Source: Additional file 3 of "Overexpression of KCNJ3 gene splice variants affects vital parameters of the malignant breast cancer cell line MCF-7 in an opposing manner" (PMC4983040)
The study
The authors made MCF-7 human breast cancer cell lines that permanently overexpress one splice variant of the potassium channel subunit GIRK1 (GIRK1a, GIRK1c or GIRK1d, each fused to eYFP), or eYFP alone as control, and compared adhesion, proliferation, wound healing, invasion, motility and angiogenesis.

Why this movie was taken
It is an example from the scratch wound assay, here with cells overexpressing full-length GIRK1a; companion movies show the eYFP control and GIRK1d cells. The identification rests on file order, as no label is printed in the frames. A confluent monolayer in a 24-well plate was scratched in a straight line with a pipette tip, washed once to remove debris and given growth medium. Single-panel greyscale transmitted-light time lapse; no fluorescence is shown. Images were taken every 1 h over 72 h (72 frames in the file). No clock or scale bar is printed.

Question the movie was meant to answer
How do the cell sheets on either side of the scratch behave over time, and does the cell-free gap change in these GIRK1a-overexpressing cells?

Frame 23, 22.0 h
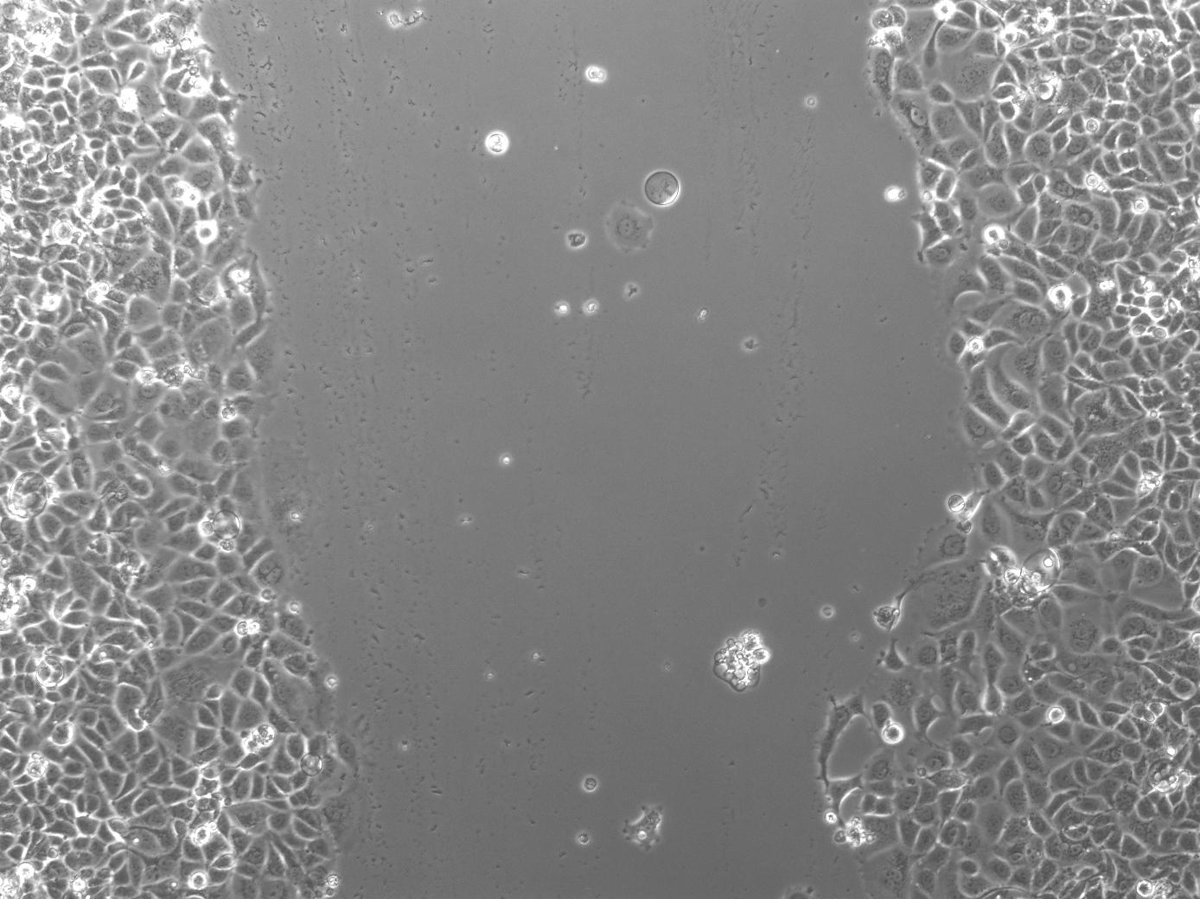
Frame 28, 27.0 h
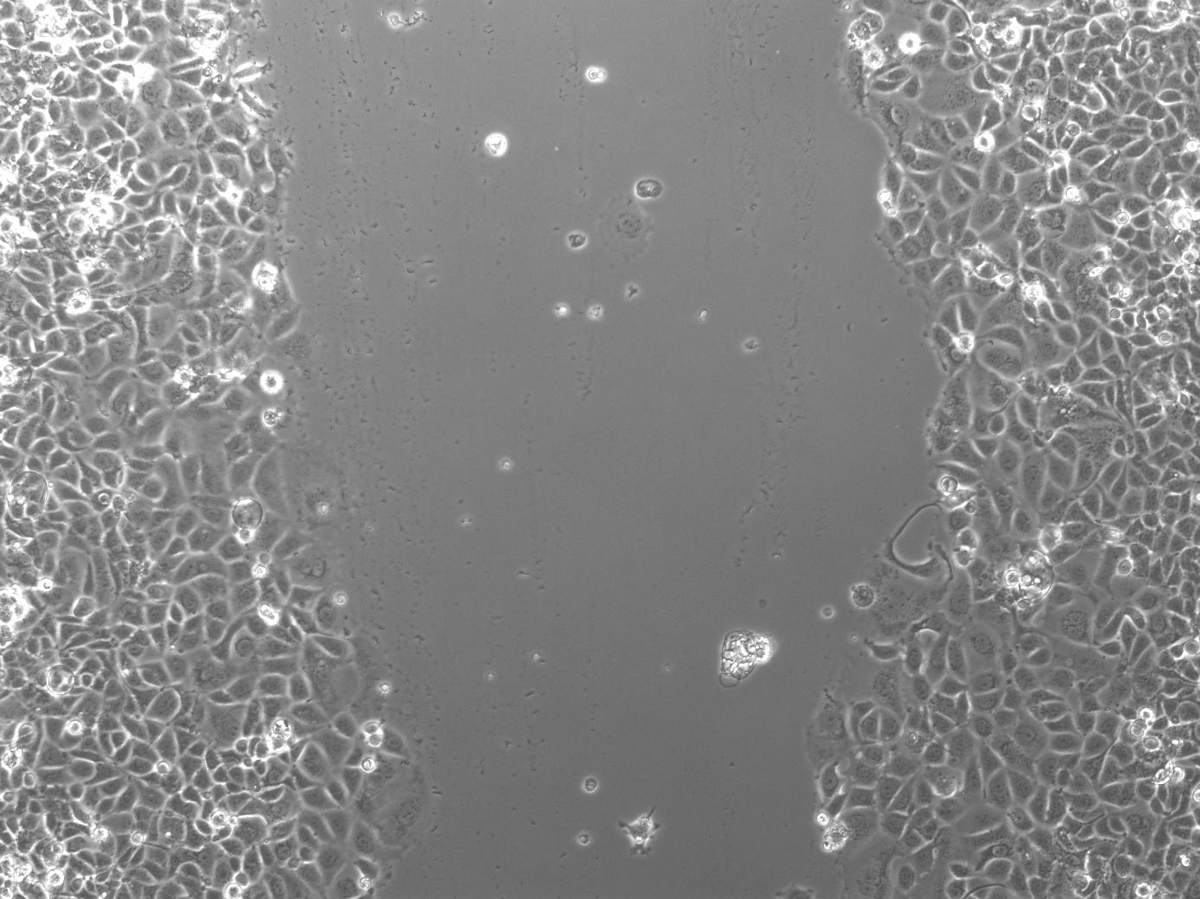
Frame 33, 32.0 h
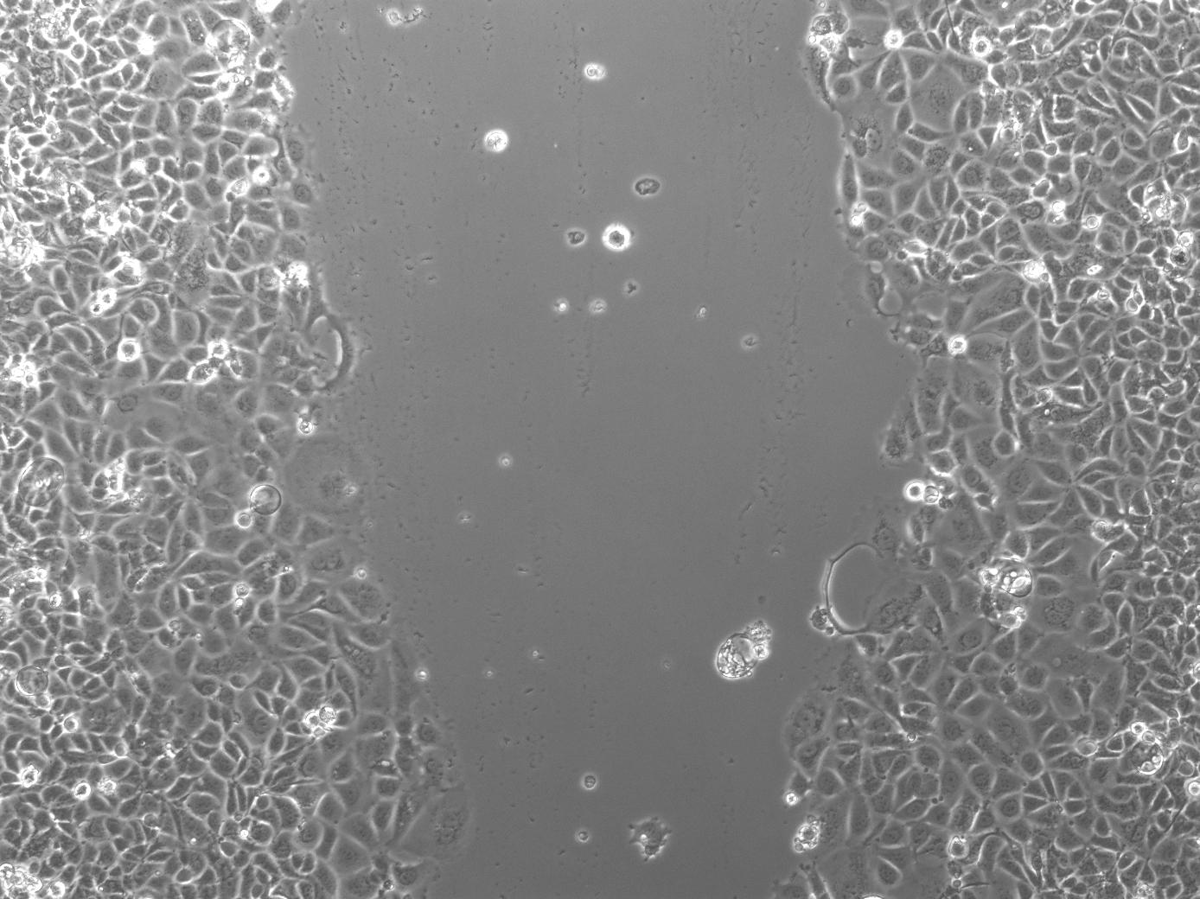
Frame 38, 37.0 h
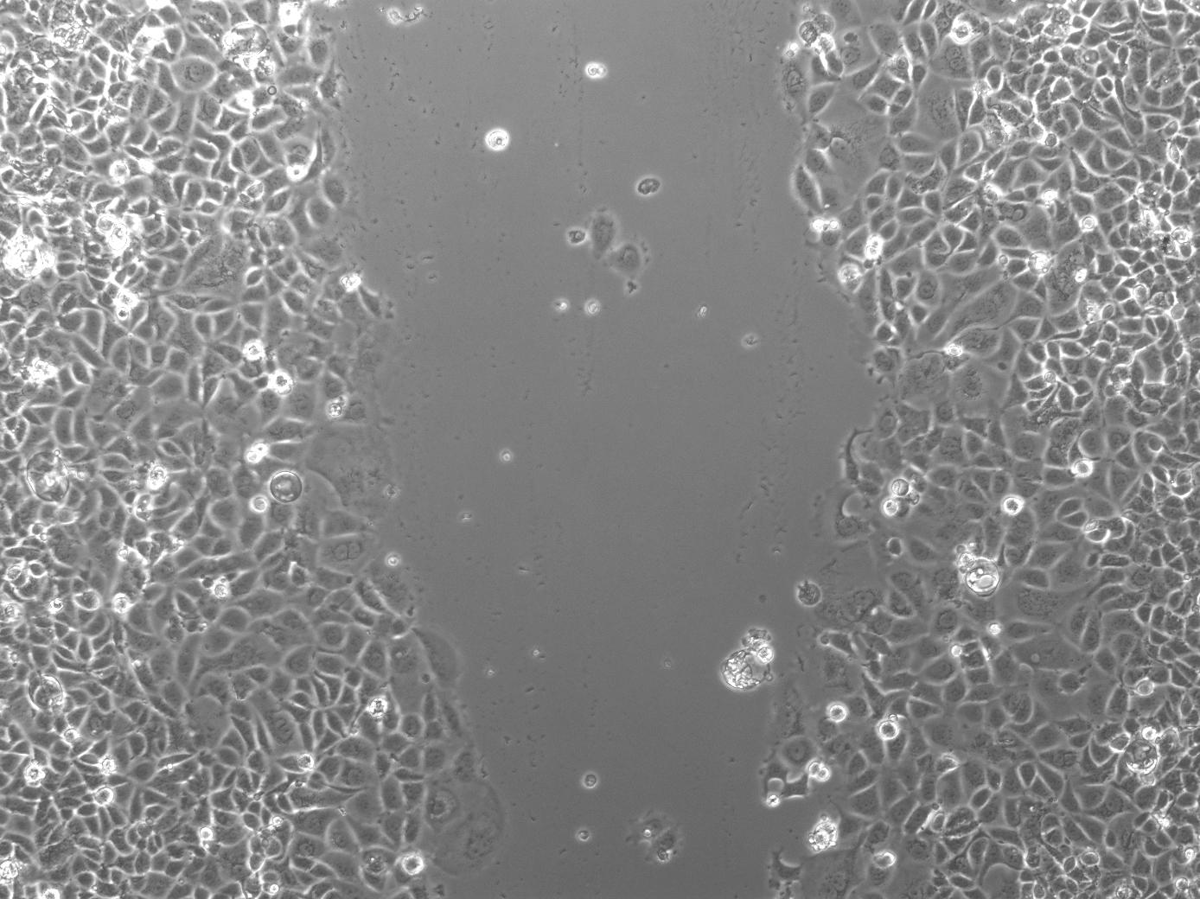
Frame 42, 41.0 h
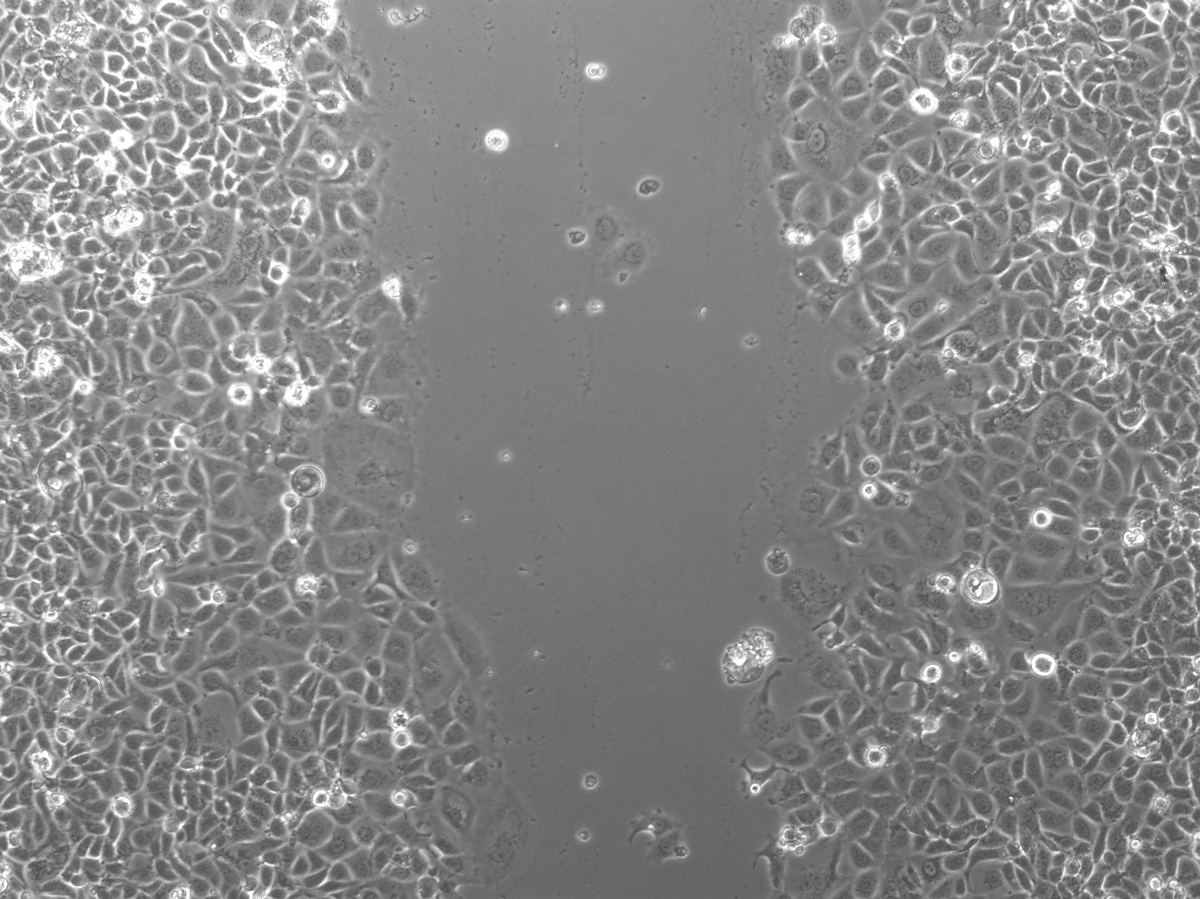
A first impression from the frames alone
A long-lived ring enclosing a smaller body, possibly a cell inside a cell. Seen in the close-up: a smooth, sharply bounded round profile, clearest at 32-41 h with an inner round body, travels with the sheet, keeps a small round cell beside it, then breaks up around 42 h and leaves a faint ring or arcs by 44-46 h. Ring-like bodies also appear elsewhere in this sheet, including concentric ones in the crowded region late in the movie. The notes do not describe them. Known: MCF-7 cells can form cell-in-cell structures by entosis. Inference: this may be an engulfed cell whose vacuole collapses after many hours. A giant vacuole, a fluid dome or a dead cell lying on the sheet would look similar.

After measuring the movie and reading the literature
Long-lived bubble in the sheet, probably dying cell
One ring with a small body inside rides the healing cell sheet for almost two days; it starts among dead-looking debris and partly resembles a swollen loose cell nearby, so a blistered dying cell is somewhat more likely than a swallowed cell, but the film cannot settle it.

What cannot be answered comes first: no z-stack, membrane label or death marker exists, so whether this body lies inside a cell is untested.

What is seen is one smooth round body with something inside it, behind the large flat cell on the left wound border. Focus or stage movement does not explain it. Its history is longer than first reported. It is a complete ring at 9 h, among bright debris present from about 2 h. It has a concentric core at 32-41 h, turns patchy at 42 h, pale and wide at 43-45 h and irregular at 47-51 h. A ring is visible again at 52-55 h and only a bright remnant at 56 h. The link across the irregular stretch is probable, not certain.

Two host-free comparison events were found. In this film, a loose cell on bare substrate loses its brightness, becomes a dark-rimmed sphere, swells and collapses to a remnant within an hour. In the eYFP control, a pair of bubbles projects over bare substrate and later shows a bright body in a shell. So a ring with contents does not by itself show engulfment. The target's start in debris and sudden end fit a blistered dying cell. Much counts against that. Neither comparison shows a stable concentric core, the loose cell kept its ring about 8 h rather than 46 h, and it did not lose and regain it. The target's slip against its neighbours is poorly measured, and much of the vertical part comes while it changes shape. The outer rim is resolved in only 3 of 6 averaged profiles.

Of five sheet bodies examined, none shows a resolved entry; one, in the GIRK1d movie, shrinks within what looks like a single cell. Ring-like bodies appear by eye in 3 of 4 other movies, including eYFP controls. That gives no support for a GIRK1a effect, but rates could not be compared because the detector failed on known rings.

The source paper's text, Fig. 5 and supplement text do not mention such bodies. The nearest paper opened, PMC5505699, reports constitutive cell-in-cell formation in adherent MCF-7; PMC6994697 reports lytic death with large blebs, swelling and rupture. MCF-7 lacks caspase-3, so the DFNA5 ballooning route is unlikely. Verdict: observation confirmed with corrected dates; blistered dying cell about 58%, cell-in-cell about 28%. Only the duration of this single case might be new.

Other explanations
1) Cell-in-cell (entosis or engulfed corpse), about 28%. FOR: concentric core at frames 33-42, long life, re-formed ring, close neighbours; MCF-7 monolayers do this constitutively (PMC5505699). AGAINST: no entry and no host nucleus or crescent resolved; start in debris. Of 5 sheet bodies examined (target; right sheet; (27,509); (371,25) late; GIRK1d left edge) none shows a resolved entry, and 1 of 5 (GIRK1d, frames 26-37) shows a refractile body shrinking within what looks like one cell. An engulfed dead body is harder to exclude than live entosis.
2) Giant vacuole or fluid dome, about 9%. FOR: smooth pale ring at frames 45-46. AGAINST: refractile contents, debris-like start.
3) Live or mitotic rounded cell on the sheet, about 3%. AGAINST: no division seen, almost two days long.
4) Focus, compression or stage artefact, about 2%. AGAINST: tracked over dozens of frames, no dip in sharpness.

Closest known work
NEAREST: PMC5505699 (opened by passages): adherent MCF7 and HCT116 form cell-in-cell structures under basal conditions, coincident with division; detached cells overlaid on adherent 16HBE monolayers penetrate barely detectably. Same line and adherent setting; differs in labelled cells and observed mitotic entry, neither present here.
PMC6994697 (opened): label-free lytic death with persistent large blebs, swelling and rupture, and post-apoptotic bodies that later crack. Like the gap cell and, less surely, the target; differs in prostate lines and quantitative phase.
PMC7822940 (opened): inner-cell fate and vacuole pH in MCF7 and others; differs in suspension-formed pairs, 24 h films, reporters.
PMC5216131 (opened): ballooning through caspase-3 and DFNA5; MCF7 lacks caspase-3, so that route is unlikely here.
PMC10657445 (abstract in search only): swelling-linked NINJ1 rupture.
LEFT AS NEW: only the roughly 46 h duration of one body in a moving wound sheet.

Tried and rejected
Automatic dark-ring detector in three wound movies: rejected, because the target scored 0.80, 0.73 and 0.82 and the gap cell 0.80, inside the range of ordinary cell outlines. Automatic radius fit on the target: often locked to inner edges; median profiles used instead, and these resolved the outer rim in only 3 of 6 frames. Slip against neighbours: weak evidence only. The lower border region is not the site described. The right-sheet body, about frames 24-72, remains undecided.

